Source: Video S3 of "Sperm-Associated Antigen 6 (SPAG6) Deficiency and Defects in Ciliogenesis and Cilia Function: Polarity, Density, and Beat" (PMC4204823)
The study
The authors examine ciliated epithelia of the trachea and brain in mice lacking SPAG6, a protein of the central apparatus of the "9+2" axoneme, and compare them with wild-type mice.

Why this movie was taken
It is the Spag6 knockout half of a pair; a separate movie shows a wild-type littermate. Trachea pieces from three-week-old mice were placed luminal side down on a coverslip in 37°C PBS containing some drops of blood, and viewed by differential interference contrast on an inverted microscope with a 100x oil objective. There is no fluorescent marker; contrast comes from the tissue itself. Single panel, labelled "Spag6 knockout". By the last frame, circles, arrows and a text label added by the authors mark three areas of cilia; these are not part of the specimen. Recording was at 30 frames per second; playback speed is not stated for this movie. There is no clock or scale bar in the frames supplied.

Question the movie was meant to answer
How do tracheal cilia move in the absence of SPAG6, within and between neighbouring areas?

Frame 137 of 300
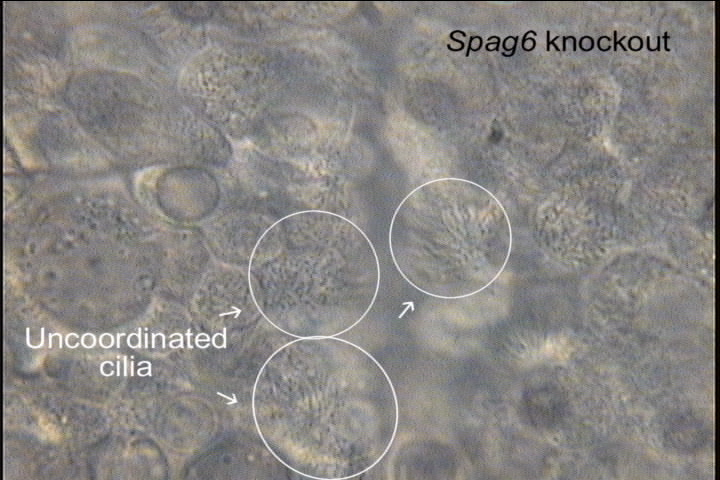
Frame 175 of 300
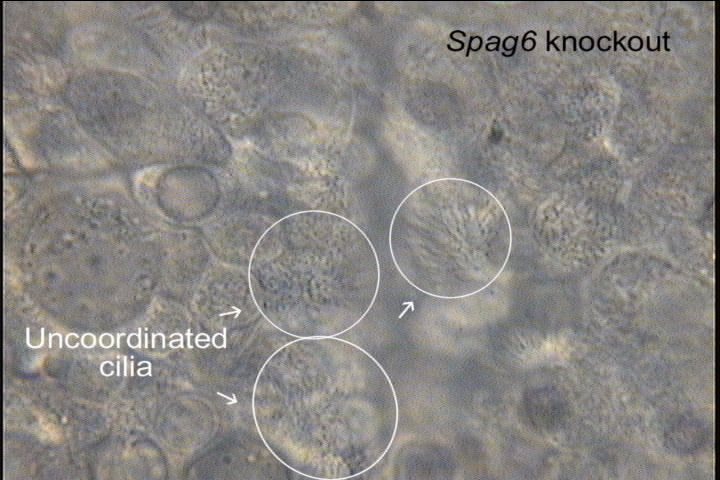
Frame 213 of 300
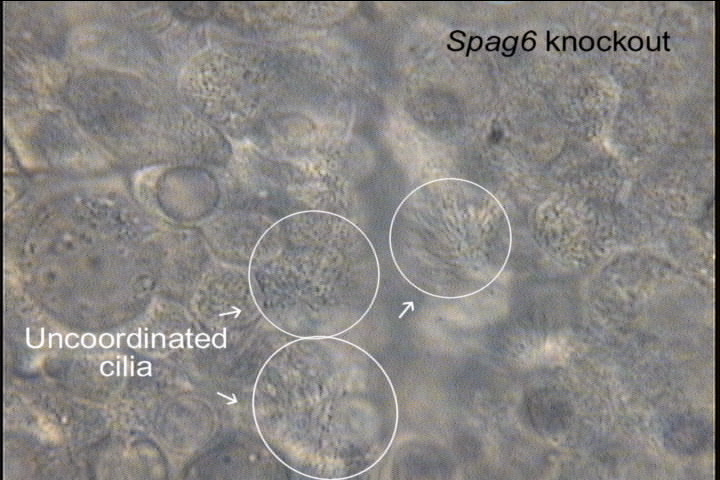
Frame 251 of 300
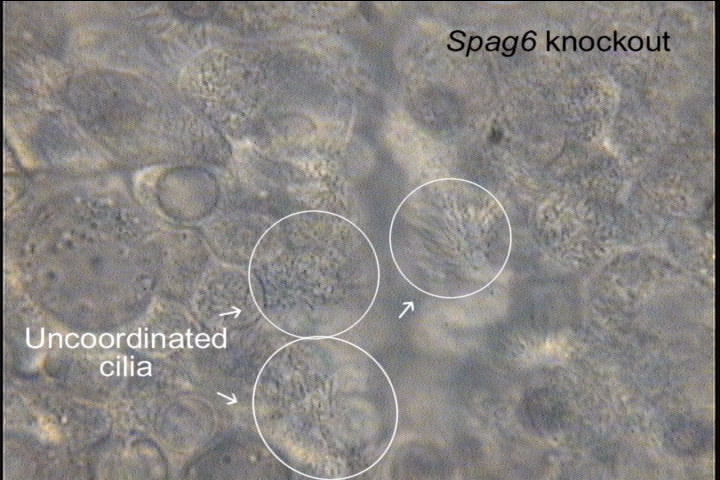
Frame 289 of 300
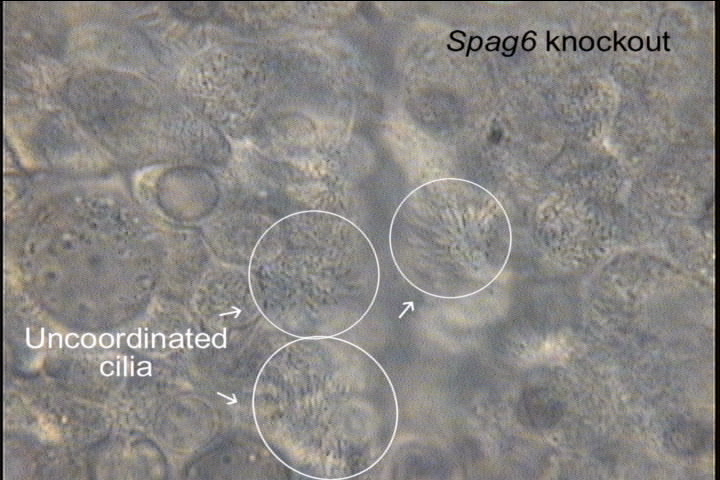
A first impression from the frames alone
Knockout cilia keep returning to one remembered row posture at irregular intervals. The frames show short, nearly parallel shafts near 137, 154, 231-240 and 274-300, with looser or speckled states between (for example 175, 257-265). The rows re-form in nearly the same part of the cell, and the last one lasts longest. Poor coordination is expected without a central-apparatus protein, but a repeated common posture is not random disorder. Inference: the axonemes may have a preferred bent state, a kind of bistability when central-pair control of dynein switching is weak, or the basal bodies beneath may share a tilt. The long final hold could also be early run-down of the explant.

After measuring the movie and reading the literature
Slow mutant cilia align again, without clear memory
In one airway tuft lacking SPAG6, slow cilia repeatedly lie side by side in much the same direction under a fixed bright strip, but no exact arrangement was shown to return; a shared lean and hold-then-step movement fit the pictures.

First, what could not be done: single shafts were not followed, basal bodies were not seen, and wild type cannot be compared at matched speed. Memory and bistability are therefore untested as mechanisms.

Cilia lacking SPAG6 beat slowly and out of step. In one tuft of one movie, short parallel shafts form, loosen and re-form. They are real: visible at about x 300-340, y 390-415, while still tissue drifts at most 0.15 pixel. Orientation coherence swings between 0.17 and 0.67.

The listed timing is only partly right. 'Row' frames 154, 274 and 282 are no more aligned than 'loose' frames 257 and 265. Rows occur earlier, and the longest run is about 180-243, not the last. Stripes persist most of the time with brief disturbances.

Does one arrangement return? Of three tests, two say no: same-pixel (0.522 against 0.520) and shift-tolerant (0.531 against 0.540). The third, shift-tolerant with the fixed background removed, is weakly positive (0.207 against 0.182; 2% of time-shifted controls reach it), and direction is tighter in ordered frames. This goes against a purely random reading. It could mean only that shafts of like direction are present again, and tightness partly follows from coherence itself. Coherence and angle each have one peak, and a weak template (weight 0.1) would have been missed by the first test.

Same place: a bright strip lies across the tuft at y 400, within one pixel. Same direction: probably a shared lean. Mutant basal-foot vectors are reduced, not zero, and neighbouring mutant shafts often sweep together in SEM. Linking either to this cell is inference.

The stronger remainder is how they move. In 3 of 3 knockout patches, steps are heavy-tailed (0.98-1.33; still tissue 0.08). Synthetic shafts give 0.09 for smooth beating, 0.39 for slow wandering and 1.31 for hold-and-step. Wild-type patches show none, but thinning the knockout movie to every eighth frame nearly removes its own signal, so that is not evidence of absence. The other knockout movie shows none in 2 of 2 patches, with weak signal. Algal mutants of the same apparatus rest and occasionally stroke; the source reports only slow, uncoordinated, opposing beats in the passages read.

Playback speed is unstated, so frequencies are conditional. High-speed tracking of single shafts, with cooled wild type, would decide.

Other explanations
These may overlap; percentages are for the main driver of the rows.
(1) Each cilium holds a few preferred positions and steps quickly between them (stop-go, possibly weak bistability), on its own clock: about 22%. For: 3 of 3 patches have 3-frame step kurtosis 0.98-1.33, against about -0.05 in surrogates and 0.08 in still tissue; synthetic shafts give 0.09 +/- 0.11 for sine motion, 0.39 +/- 0.16 for slow random motion, 1.31 +/- 0.27 for hold-and-step; kymographs show dwell and step. Against: single shafts not tracked; wild type not comparable; synthetic shafts are simple; pausing between strokes need not be mutant-specific.
(2) A collective remembered row posture, as claimed: about 8%. For: 1 of 3 recurrence tests, tighter direction when ordered. Against: 2 of 3 tests null, one peak in angle and coherence.
(3) Explant run-down: about 2%. Against: last run not longest; coherence dips at 246-264 just before.
(4) Pure artefact or local change of focus: about 3%. Drift is excluded; change of depth of the brush is not.

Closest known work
Nearest opened: PMC4204823 (source): same tissue and movie, slow uncoordinated beat, reduced basal-foot alignment. What is left: realignment in one direction in one tuft, and hold-and-step movement statistics. PMC7999657 (opened, passages): review; algal pf16 (SPAG6 orthologue) flagella nearly paralysed, stiffly extended, tips twitching; hyd flagella rest 'hands down', with occasional quick strokes. Same: rest positions with intermittent strokes after central-apparatus loss; differs: alga, more severe. PMC7382491 (opened, passages): Rsph9-null mouse ependyma, disorderly rotational beat; other gene and tissue. PMC4231073 (opened, passages): Spag6 middle ear, random basal feet, uncoordinated beat inferred. PMC9981940, PMC7147805: opened by keyword, no match. PMC7005269, PMC7378221, PMC7616080: abstracts in search only.

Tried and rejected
Changed on re-check: my first report called the memory claim not real; the shift-tolerant, background-removed test is weakly positive, so that was too strong. Whole-field differences: noise-dominated. Beat-peak search: no clear knockout peak. Deviation-correlation blocks: maximum 0.35 beyond 25 frames, 0.30 in still tissue. Two-component mixtures: worse than one. Strip brightness as driver of coherence: r=-0.17. S4 as repeat: too weak. S1 as negative control for steps: invalid by thinning test. First S1 pass included a black last frame; redone.

